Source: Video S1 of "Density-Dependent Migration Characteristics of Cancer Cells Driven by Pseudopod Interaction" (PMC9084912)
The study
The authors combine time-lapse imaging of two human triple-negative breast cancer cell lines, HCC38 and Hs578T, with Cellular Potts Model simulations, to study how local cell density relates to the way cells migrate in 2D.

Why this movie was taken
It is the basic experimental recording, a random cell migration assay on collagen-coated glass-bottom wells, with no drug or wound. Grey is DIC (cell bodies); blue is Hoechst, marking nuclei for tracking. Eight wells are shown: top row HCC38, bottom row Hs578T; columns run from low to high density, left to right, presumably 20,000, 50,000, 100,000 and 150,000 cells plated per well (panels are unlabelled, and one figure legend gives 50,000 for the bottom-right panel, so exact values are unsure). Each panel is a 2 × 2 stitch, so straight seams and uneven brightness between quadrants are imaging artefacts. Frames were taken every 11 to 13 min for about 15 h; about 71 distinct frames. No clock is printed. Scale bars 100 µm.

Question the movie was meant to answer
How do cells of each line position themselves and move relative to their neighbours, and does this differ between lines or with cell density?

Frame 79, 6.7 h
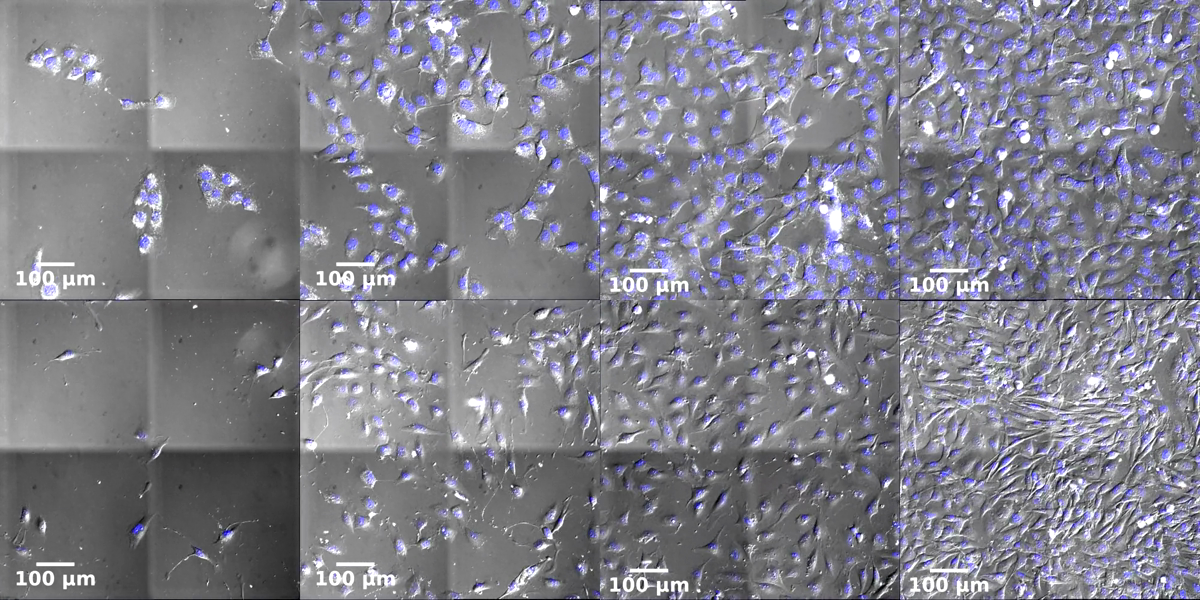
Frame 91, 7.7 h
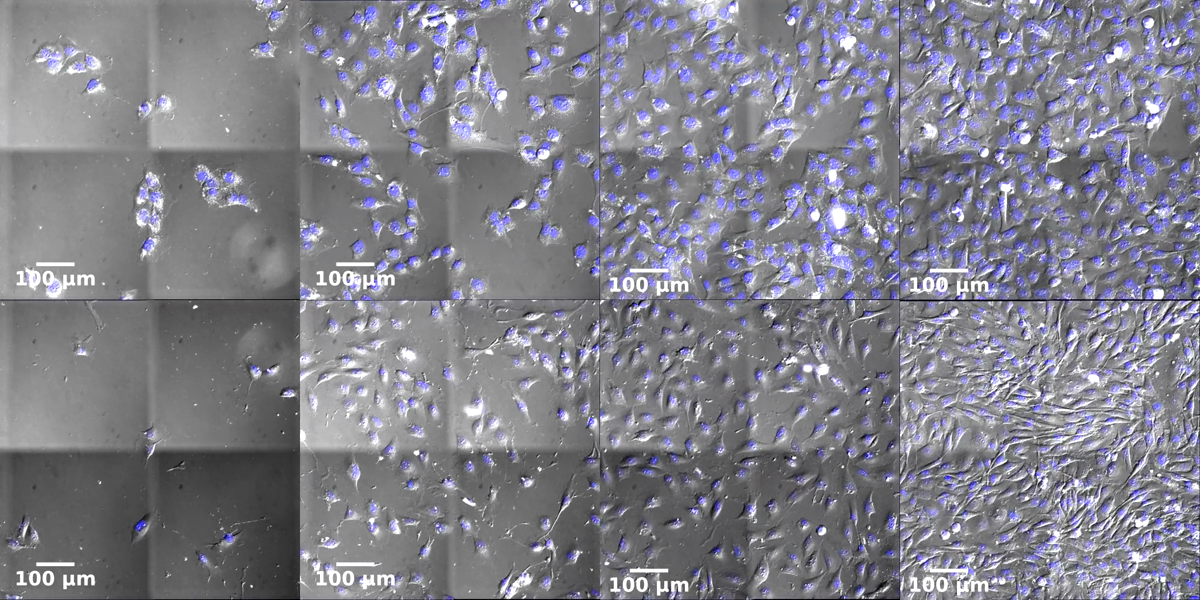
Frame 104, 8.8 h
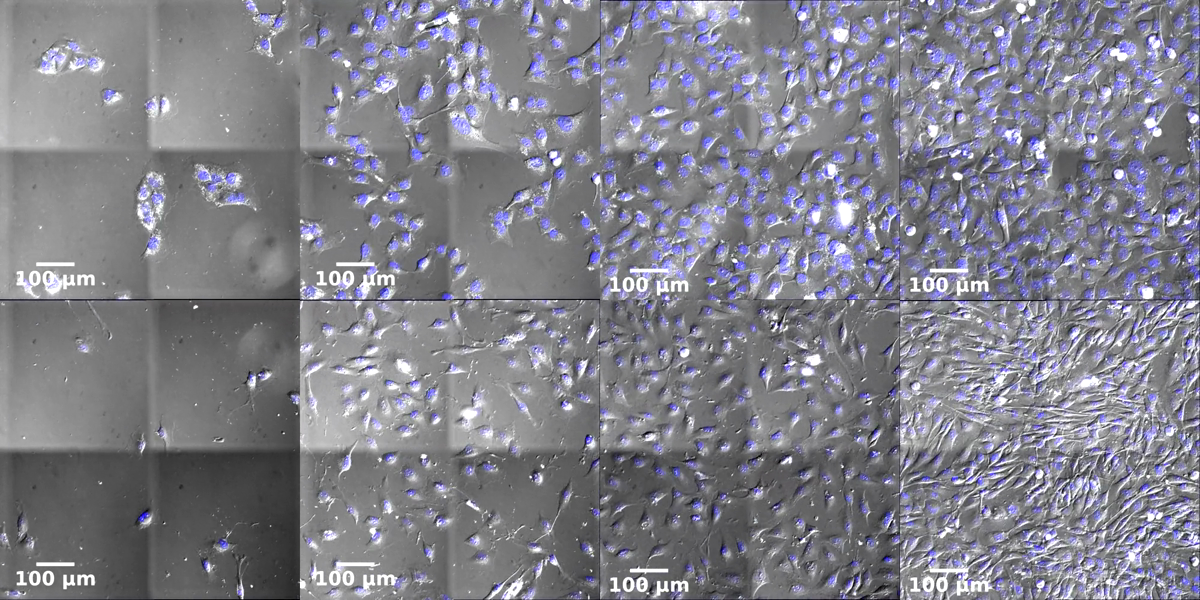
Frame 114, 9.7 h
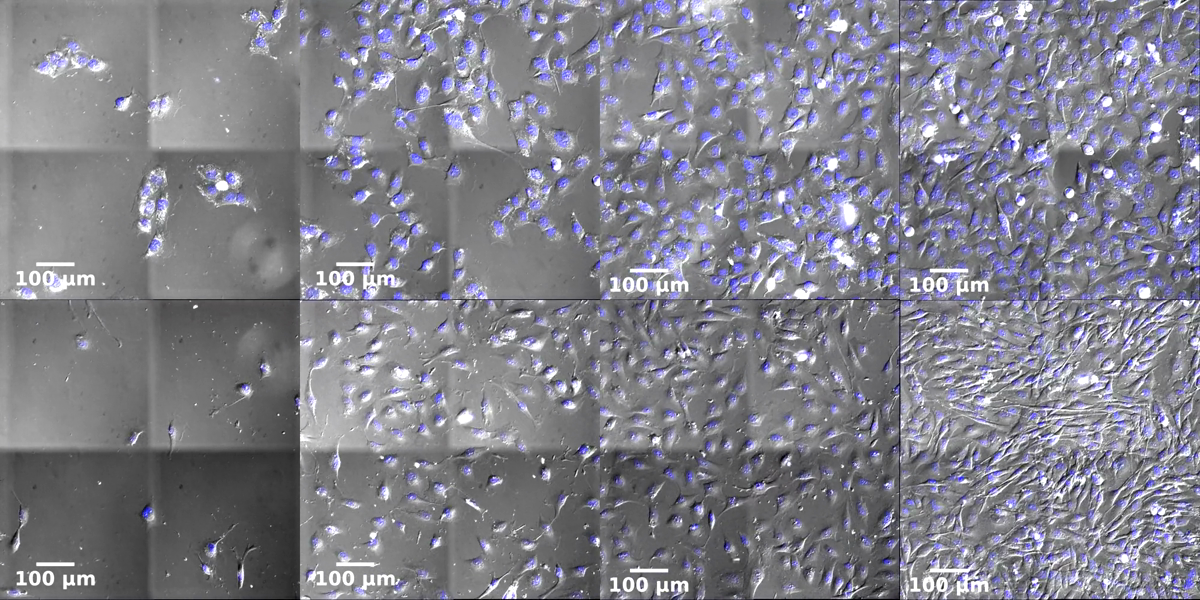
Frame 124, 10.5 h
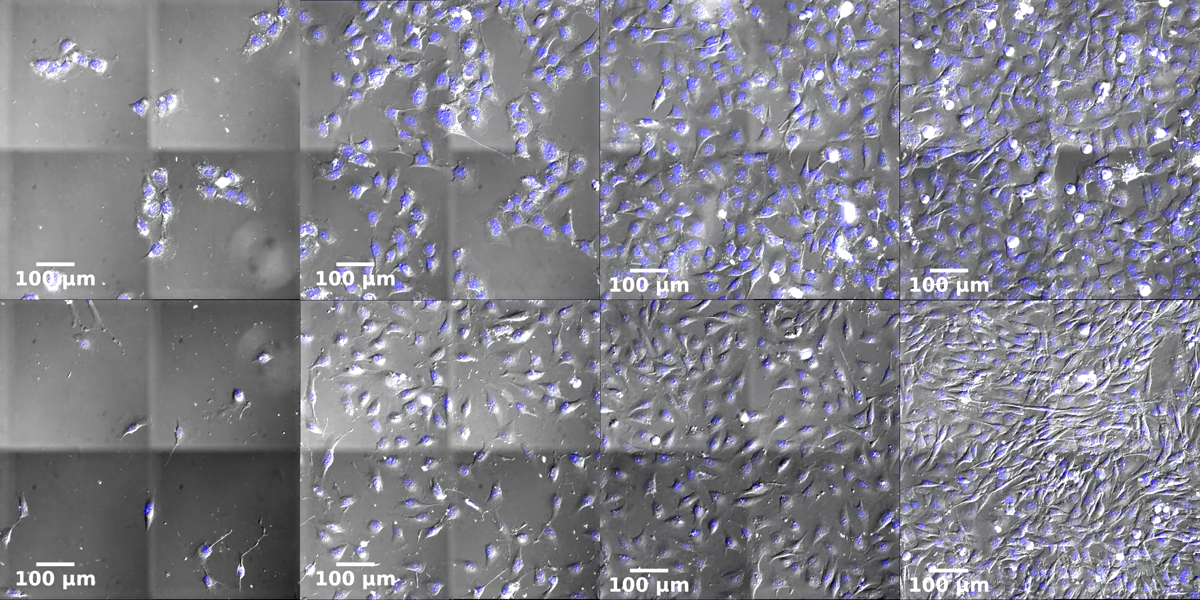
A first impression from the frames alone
An HCC38 cell changes groups across a gap previously spanned by a fine process. Seen: from 6.3 h the stretched pair sends a process nearly or actually bridging to the elongated island; the link is hard to see by 7.7 h; the island's end cell moves in that direction, is separate by 8.7 h and joins the pair by 10.5 h while the pair hardly moves. Inference: the process may have selected the emigrant or left an adhesive membrane or matrix track that it followed, so a transient tether could direct later recruitment. An invisible persisting thread, a soluble attractant or coincidence remain possible. Simple cohesion does not explain why a cell leaves a multi-neighbour island for a smaller group.

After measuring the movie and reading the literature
Cancer cell crosses to a group it touched
In a sparse culture, one breast cancer cell was linked to a nearby pair by a thin bridge, then left its own group and joined them within about four hours; the paper prints this same event as its Figure 5A, and of the two such crossings seen only this one had a bridge visible before the cell left.

The event is real, and it is one event. In the sparsest HCC38 well the end cell of an elongated island becomes linked to a neighbouring pair by a fine process, leaves, crosses the gap and joins them. The link is clearest at 6.3-6.4 h and 7.3-7.5 h; after 7.7 h only fragments remain. A path test gives dark gaps of 2-6 pixels in those frames against 13-57 in background at f59-114. The nucleus was followed throughout. The cell is separate at about 8.6 h and joins by 10.5-11 h.

The cause is untested. Showing that a bridge directs later recruitment needs many departures scored for earlier bridges, a membrane or matrix label, and bridge cutting. The movie offers none of these, and the other movies are simulations.

What can be counted does not favour the idea. Two cells crossed from this island to this neighbour, and only 1 of 2 had a visible bridge before departure. The earlier one, which became the pair's left cell, left when the gap showed no more than background. A cell in another island moved about 70 µm with no group close ahead.

Direction also fails to help. While the bridge was visible the emigrant moved 53 degrees off its axis; only afterwards did it move within 5-16 degrees of it. The axis and the bearing to the target differ by just 1-18 degrees, so following a track and approaching a neighbour look the same. Most of the travel came after the visible bridge was gone, and the cell made new contacts at 9.3-10.3 h, so no lasting trace is required. A trace or unseen thread is not excluded.

Two statements by the first reader need correction. The end cell had its own process out before the link formed, so the bridge was not simply sent by the pair. And the pair's left cell moved 56 µm during the bridge period and 41 µm more afterwards.

The most economical account is pseudopod-driven exchange between loosely adhesive groups. The source paper uses this very cell as its example in Figure 5A, with arrows on the bridge, remnants and later re-contact, and describes sticky pseudopods that seem instrumental in moving between clusters. Figures 1-3 and S1-S6 show population measures and the same well, with no test of bridge-guided recruitment. Thin tethers in sparse carcinoma cultures and breast cancer cells following membrane tracks are published. What remains new is small: an earlier emigrant on the same route, and an untested memory idea.

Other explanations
1. Residue or matrix track left by the bridge guides the cell (about 8%). For: remnants at f91-96 lie ahead of it; path within 8 µm of the bridge line from f89; heading 5-16 degrees off that axis after the break. Against: bridge axis and bearing to the target differ by only 1-18 degrees throughout, so the test cannot separate track from target; remnants are not seen along the later route; 1 of 2 crossings had no visible bridge before leaving (longest dark run 15-28 px to f36; down to 9 px at f41, when the cell was already on its way). That earlier cell also headed 27 degrees off the lone cell.
2. Track left by the first emigrant's body (about 5%). For: 3-8 µm from its path at f114-124. Against: 38-63 µm from it up to f99.
3. Invisible persisting thread (about 5%): below DIC resolution, not excluded; new contacts make it unnecessary.
4. Soluble attractant or chance move to a near neighbour (about 12%): one event gives no statistics; authors leave soluble signals open.
5. Artefact: rejected. Nucleus and body move together over more than 20 distinct frames.

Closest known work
PMC9084912 (opened, source): nearest; same event and same pseudopod explanation. Left as new: only that the left pair cell was an earlier emigrant, the timing and headings, and the untested memory idea.
PMC5862898 (opened, tether passages): sparse 4T1 mammary carcinoma cells in loose clusters joined by thin tethers, E-cadherin dependent. Same: tethered loose clusters. Differs: in the passages read tethers restrict departure from the cell's own cluster.
PMC10431708 (opened, passages): fibroblasts leave membrane tracks from retraction fibres that MDA-MB-231 breast cancer cells adhere to and follow. Same: the track mechanism proposed by the first reader. Differs: fibroblast tracks, tested directly.
PMC10483614 (opened, passages): 3D cancer clusters coalesce through protrusions; secreted factors proposed. Differs: 3D, whole clusters, days.
PMC8257581 (not opened; search result only): migration guided by long-lived spatial memory.

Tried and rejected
Heading test of bridge axis against target bearing: does not discriminate after the break, and goes against pulling along the bridge while it is visible. Bridge metric with one shifted background path per frame, and on the earlier crossing: at f14-34 that gap (16-28 px) looks like background (19-26 px); at f1-11 it is shorter than background (15-22 against 32-51), probably because the path passes over cell bodies, not checked. Emigrant as the cell that briefly left and returned at 1-5 h: nearest-position reading makes it a different cell, but nuclei touch at f59-64, so likely, not certain. Middle island's lowest cell: tracked from (149,245) at f99 to (175,248) at f176, about 70 µm to the right, trailing a process toward its own group; no group is close ahead, though a cell is present near the lower right corner, far off, at f176. Video5 viewed but group changes not scored; Video4 and Video6 decoded but not viewed. Denser HCC38 wells not scored.

